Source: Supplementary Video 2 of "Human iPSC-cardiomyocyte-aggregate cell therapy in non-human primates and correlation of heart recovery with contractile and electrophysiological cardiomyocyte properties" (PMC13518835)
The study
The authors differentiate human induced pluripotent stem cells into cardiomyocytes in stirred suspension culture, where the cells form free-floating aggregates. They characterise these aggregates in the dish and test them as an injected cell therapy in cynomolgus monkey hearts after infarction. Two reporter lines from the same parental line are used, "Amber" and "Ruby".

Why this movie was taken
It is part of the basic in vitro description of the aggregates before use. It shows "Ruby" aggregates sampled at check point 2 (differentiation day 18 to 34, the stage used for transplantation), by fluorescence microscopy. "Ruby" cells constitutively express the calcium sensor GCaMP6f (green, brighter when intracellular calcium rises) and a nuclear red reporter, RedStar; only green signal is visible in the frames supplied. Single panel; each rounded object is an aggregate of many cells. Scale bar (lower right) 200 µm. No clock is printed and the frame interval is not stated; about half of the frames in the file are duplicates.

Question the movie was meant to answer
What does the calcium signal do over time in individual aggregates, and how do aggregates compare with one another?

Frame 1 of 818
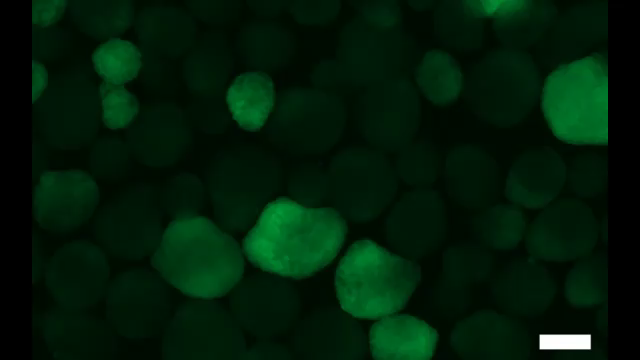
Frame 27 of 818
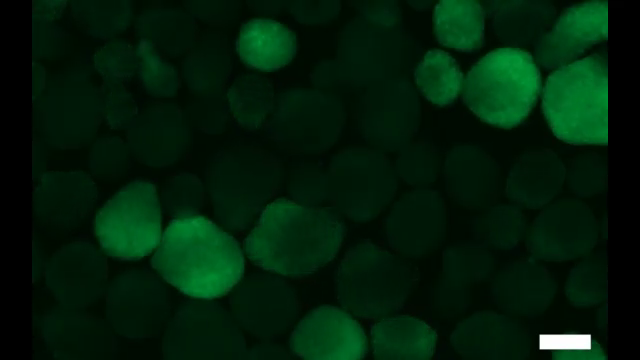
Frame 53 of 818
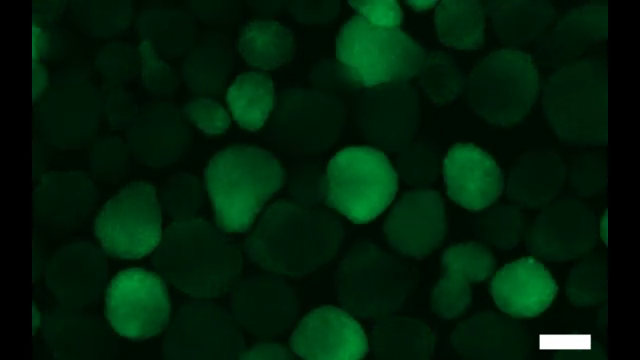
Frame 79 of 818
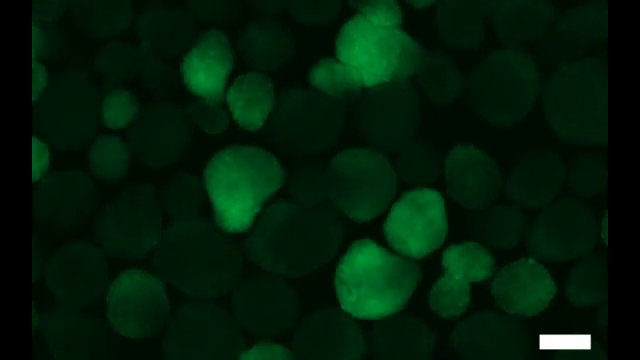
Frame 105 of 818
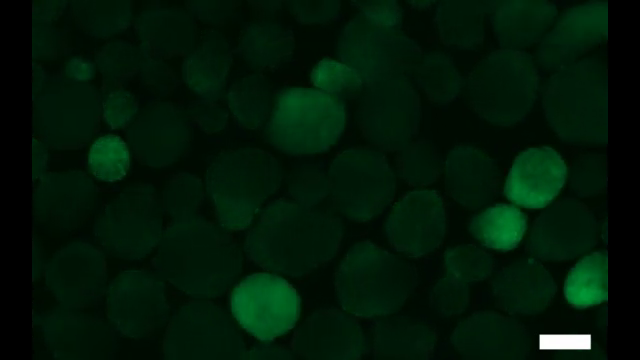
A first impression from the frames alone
The bright flank is more pronounced during decay than during rise. Seen: while rising (frames 140 and 443) the lobed body looks nearly uniform at intermediate signal. While falling (24, 27, 327, 490, 793) one flank stays bright and the middle and opposite side are already dark. The notes attribute the patchiness to sensor amount or thickness, but a fixed gain map should look similar in both phases at equal mean signal. Inference: the flank may have a longer action potential or slower calcium removal, so recovery is regionally dispersed inside one coupled body. Compression smooths quickly brightening frames and could hide fine texture, although a body-wide gradient is harder to erase.

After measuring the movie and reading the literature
One side of heart-cell clump fades slower
In one floating clump of human heart muscle cells, the calcium glow of each beat switches on almost together but fades more slowly on one bright flank, in all five full beats, and most other clumps also fade more slowly where they are brightest.

Cells in a coupled heart-muscle aggregate are excited nearly together, but each region may recover at its own pace. The first reader saw that the lobed aggregate looks patchier while dimming than while brightening. In all five complete beats this holds: at equal mean brightness the left flank is 1.22 times the centre on the rise and 1.60 times on the decay. "Nearly uniform" is too strong for the rise.

Normalised traces do not superimpose. The flank lags by 0.3 kept frame at half-rise, then 1.1 at half-decay and 3.1 near the end. Its decay constant is longer, 4.1 against 3.5 frames, while time near the peak is not. That points to slower decay rather than a longer plateau. Voltage, calcium stores and sensor amount were not measured, so the cause is untested.

The important controls cut both ways. One shared time course with a fixed gain map, sent through eight codec settings, gave a decay ratio of at most 1.33 and a half-decay lag of at most 0.20. Simulated in-plane contraction gave no more. The flank therefore survives, although strong compression can flatten the rise.

Across the field, a rim-slower-than-core pattern first looked general (36 of 42). It does not survive: the compressed fixed-gain movie shows a rim delay in 30-31 of 32 aggregates, of nearly the real size. I withdraw it. What does survive is that the brightest quarter of an aggregate has a longer decay constant than the dimmest in 30 of 32 aggregates, where compression biases the opposite way. That same link is the weakness of the biological reading. Bright regions also rise later in 32 of 32, as expected if more sensor buffers calcium and slows both limbs. A few aggregates break the rule, and brightness mixes sensor amount with thickness, so sensor load and physiology stay unresolved. Out-of-plane motion and depth mixing were not testable.

The other movie has no calcium channel. The source text and the supplementary pages I opened show flashing aggregates, single-cell patch clamp and engineered-tissue measurements, but no map of decay within an aggregate; main figures could not be opened. The nearest paper maps distinct action potential regions inside stem-cell-derived clusters (PMC4700458), and neighbouring myocytes in mouse heart differ in calcium decay (PMC4290493). What is left as new is modest: a calcium-sensor counterpart in suspension aggregates at transplant stage, firmly measured in one lobed body and tied to brightness in most others, with its cellular meaning open.

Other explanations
1. Sensor load (about 0.3): more GCaMP6f in the flank would slow both limbs. For: left is brighter at rest and peak, with both time constants longer; bright quarters rise later in 32 of 32 and have a longer decay constant in 30 of 32. Buffering slows decay in iPSC cardiomyocytes (PMC9061684, troponin, not GCaMP). Against: 4 of 32 do not show slower bright quarters, and no between-aggregate link (rho -0.21, p 0.25), although aggregate size is a confounder (size vs decay constant rho -0.51). Brightness also reflects thickness, so sensor amount was not measured.
2. Widefield depth mixing or out-of-plane contraction (about 0.2): not testable here. In-plane contraction of 2-4% does not reproduce it; left outline positions at 180 and 200 degrees shift about 2 px or less, though other angles shift up to about 4 px.
3. Codec (about 0.1 for the flank): explains part of the flatter rise and all of the average rim-core difference, but not the flank decay or the bright-dim difference.
4. Conduction delay: at most 0.32 of the 1.11-frame half-decay lag. It contributes but is insufficient.
5. Neighbour light: a bump of about 4 grey levels at variable phase, against a constant lag. Unlikely as the main cause.
6. Fixed gain or display gamma with one shared time course: cannot give two patterns at one mean; rejected.

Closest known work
Nearest, opened: PMC4700458, optical voltage mapping of hESC cardiomyocyte clusters; 14 of 32 clusters held cells of different action potential groups in separate regions, not attributed to conduction delay. Same: regional recovery differences in one coupled cluster. Differs: voltage, mm-scale, paced. Left as new: the calcium-sensor decay counterpart in suspension aggregates at transplant stage, and its link to bright regions.
PMC4290493 (opened): adjacent myocytes in intact mouse heart differ by 30-60% in calcium decay constant. Differs: single-cell scale, adult, dye.
PMC9061684 (opened): stronger myofilament buffering slows calcium decay in iPSC cardiomyocytes. Differs: mutation, isolated cells.
Abstract only: PMC5138832 (GCaMP kinetics can distort transients), PMC13710728 (engineered heart tissue mapping), PMC11838751 (organoid activation maps).

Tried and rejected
- Rim decays more slowly than core across the field: dropped, because a fixed-gain movie passed through the codec gives the same sign and nearly the same size (30-31 of 32).
- "Uniform" rise: narrowed; the flank is already 1.2 times the centre, and codec smoothing can flatten the rise.
- In-plane contraction, saturation and longer plateau, and duplicate frames: not found to explain the flank.
- Conduction delay alone: too small.
- Optical-flow correction left the difference map (r 0.80-0.92), but its vectors are partly non-physical, so it is not counted as evidence.
- Beat-to-beat reproducibility of maps: not counted against the codec.
- Regression showing rim position as an independent predictor (32 of 32): withdrawn as biology for the same codec reason.

